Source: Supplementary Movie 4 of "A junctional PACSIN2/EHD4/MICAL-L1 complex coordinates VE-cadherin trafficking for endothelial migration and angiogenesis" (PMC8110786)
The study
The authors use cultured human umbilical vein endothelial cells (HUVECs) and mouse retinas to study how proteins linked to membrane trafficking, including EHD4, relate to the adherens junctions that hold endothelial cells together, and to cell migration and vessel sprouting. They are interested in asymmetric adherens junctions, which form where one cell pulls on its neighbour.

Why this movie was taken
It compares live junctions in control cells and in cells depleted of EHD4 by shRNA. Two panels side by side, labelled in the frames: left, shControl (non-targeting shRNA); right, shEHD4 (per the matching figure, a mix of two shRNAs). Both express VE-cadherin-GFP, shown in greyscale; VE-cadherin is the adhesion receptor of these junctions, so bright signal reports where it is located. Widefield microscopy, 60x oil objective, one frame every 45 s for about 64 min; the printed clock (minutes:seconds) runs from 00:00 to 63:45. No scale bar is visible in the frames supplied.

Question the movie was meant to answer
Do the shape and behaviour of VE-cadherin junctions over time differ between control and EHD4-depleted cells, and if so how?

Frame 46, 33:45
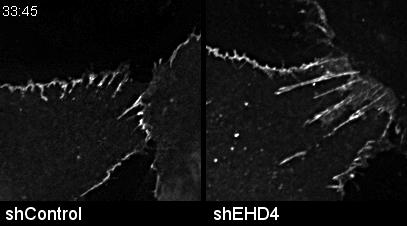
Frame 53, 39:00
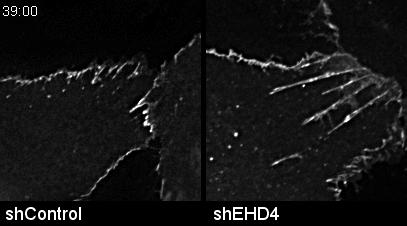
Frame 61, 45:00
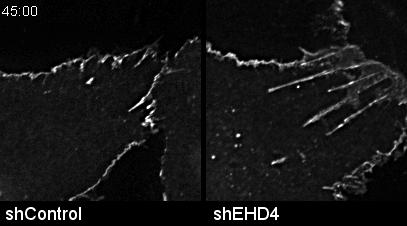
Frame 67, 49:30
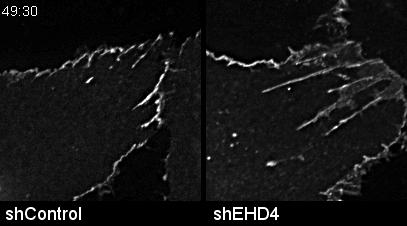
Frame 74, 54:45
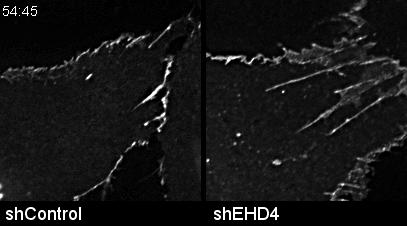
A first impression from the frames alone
The broken finger keeps a thread and a dotted track for many minutes, as if a membrane tube were slow to be cut. Seen: after the shaft breaks by about 32:15, faint dots lie along its old path (34:30-41:15). At 47:15-49:30 a thin thread still joins the compacting bulb to a forward fragment, and by 54:45-56:15 it is a row of dots with the bulb still present. The control tooth that breaks near 42:00 leaves a compact bulb with no visible thread. Known: EHD-family ATPases act on membrane tubules, and some help sever them. Inference: the finger may be a membrane tube held inside the follower cell. Without EHD4 it might thin and bead rather than be cut cleanly, so EHD4 could act in the final scission as well as in uptake. Against this, another depleted finger separated from its bulb early without an obvious thread, and the control tooth was much smaller.

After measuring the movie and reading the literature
Torn junction finger trails a thread and beads
In one endothelial cell lacking EHD4, a torn-off piece of cell junction trails a faint thread and dots for about twenty minutes; cells that were not depleted also leave lasting dots, and there are too few events to say whether EHD4 matters to the thread.

What cannot be answered comes first. Whether EHD4 loss prolongs the thread needs many size-matched breaks, rescue, and a membrane or surface-access label. I could score three breaks in depleted cells and two in controls, so cause and mechanism are untested.

When one endothelial cell pulls on another, VE-cadherin junctions are drawn into fingers. In the depleted panel the lowest finger snaps and leaves its rear piece in the follower cell. The thread the first reader saw is real in this one event: over frames 59-86 the line from bulb to forward fragment exceeds all random paths in 26 of 28 frames, though in 6 of them its weakest point is not above background.

The sequence differs from the reader's. The shaft fades from frame 31 and breaks at about frame 36, six minutes earlier than stated, near the paper's 28-minute arrowhead. At 6 of 6 frames tested between 36 and 46 the gap to the surviving finger has no signal above random paths. The later thread lies on the detached side, where the remnant's front end has withdrawn and left beads. That fits a lost piece rounding up better than a link still waiting to be cut.

Several results go the other way. The gap regains faint signal in 5 of 8 later frames, and at frame 68 it may be continuous; my first statement that it stayed empty was wrong. A tail lasting over ten minutes follows 2 of 3 depleted breaks, against 0 of 2 in controls, where the tooth's neck lasts a few minutes and only 2 of 12 bead pairs in the wound movie are linked. The fingers differ in size and the control background is brighter, so this is a hint only.

Dots alone are not a sign of EHD4 loss. They trail fingers in 3 of 3 other movies opened, all with non-depleted cells: control cells in Movie 5, four to six beads lasting at least nine minutes on one track; beside an EHD4-GFP cell in Movie 3; and in Movie 2.

The paper shows this finger as its example of rupture, and its model figure already draws a membrane tube, a break and a long detached closed piece. It does not describe the thread or beads in the passages read. Transfer of VE-cadherin pieces between endothelial cells and EHD4's help in endosomal fission are published. What is left is one remnant's thread, with slower severing or clean-up possible but unproven.

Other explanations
1. Slow scission of a membrane tube without EHD4 (first reader): about 15%. For: tails in 2 of 3 depleted and 0 of 2 control breaks; late faint gap signal; published EHD4 role in recruiting fission machinery. Against: no gap signal in frames 36-46; one depleted finger parts cleanly; dots occur without depletion. A tube too thin or too poor in VE-cadherin to see remains possible.
2. Slower clearance of an already cut remnant without EHD4: about 12%. For: the same tails. Against: same small n, fingers not size-matched.
3. Surface retraction fibre, or vesicles on a track: about 10%. Dots drift slowly rearward and stop, unlike fast transport; a fibre is not excluded.
4. Noise, sharpening or compression: under 3% for the thread; processing may exaggerate beads.
Not exclusive: the fragment may carry neighbour membrane (trans-endocytosis, published), untestable here because both cells carry the same GFP. Finger length probably contributes to the left-right contrast: the control tooth is much smaller; untested.

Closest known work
PMC8110786 (source; opened, passages): nearest; same finger, break, tube and detached remnant model. Left as new: only the thread and bead sequence of one remnant. PMC3946293 (opened, passages): VE-cadherin pieces bud from junctions into the neighbouring endothelial cell, not inhibited by dynasore; no EHD4 test in the passages read. PMC4947187 (opened, passages): VE-cadherin internalised from trailing ends; 81% of vesicles endocytosed, 9% transferred from neighbours; pacsin2, not broken-finger threads. PMC7511005 (opened, passages): EHD4 needed for EHD1 recruitment to sorting endosomes, loss gives enlarged endosomes; not junctions. PMC13282721 (abstract opening only): EHD review.

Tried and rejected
Rejected: thread is noise; dot movement is stage drift; dots are specific to depletion. Withdrawn from my first report: 'the gap stays at background to frame 86' (a check shows signal in 5 of 8 later frames) and 'drift is small' without the 2.5-2.9 px steps. Weak: the frame 36 and 40 gap tests span only 6-8 px; a check minima at frames 32-34 lie beyond the remnant and were not used; Movie 5 bead test has bright nulls (means up to 76). Movie 5 control detached rod (frames 92-111) was seen, not scored. Movie 5 shEHD4 shows beaded fingers but no break was scored; one control region gave no clear break. Breaks were chosen by eye.

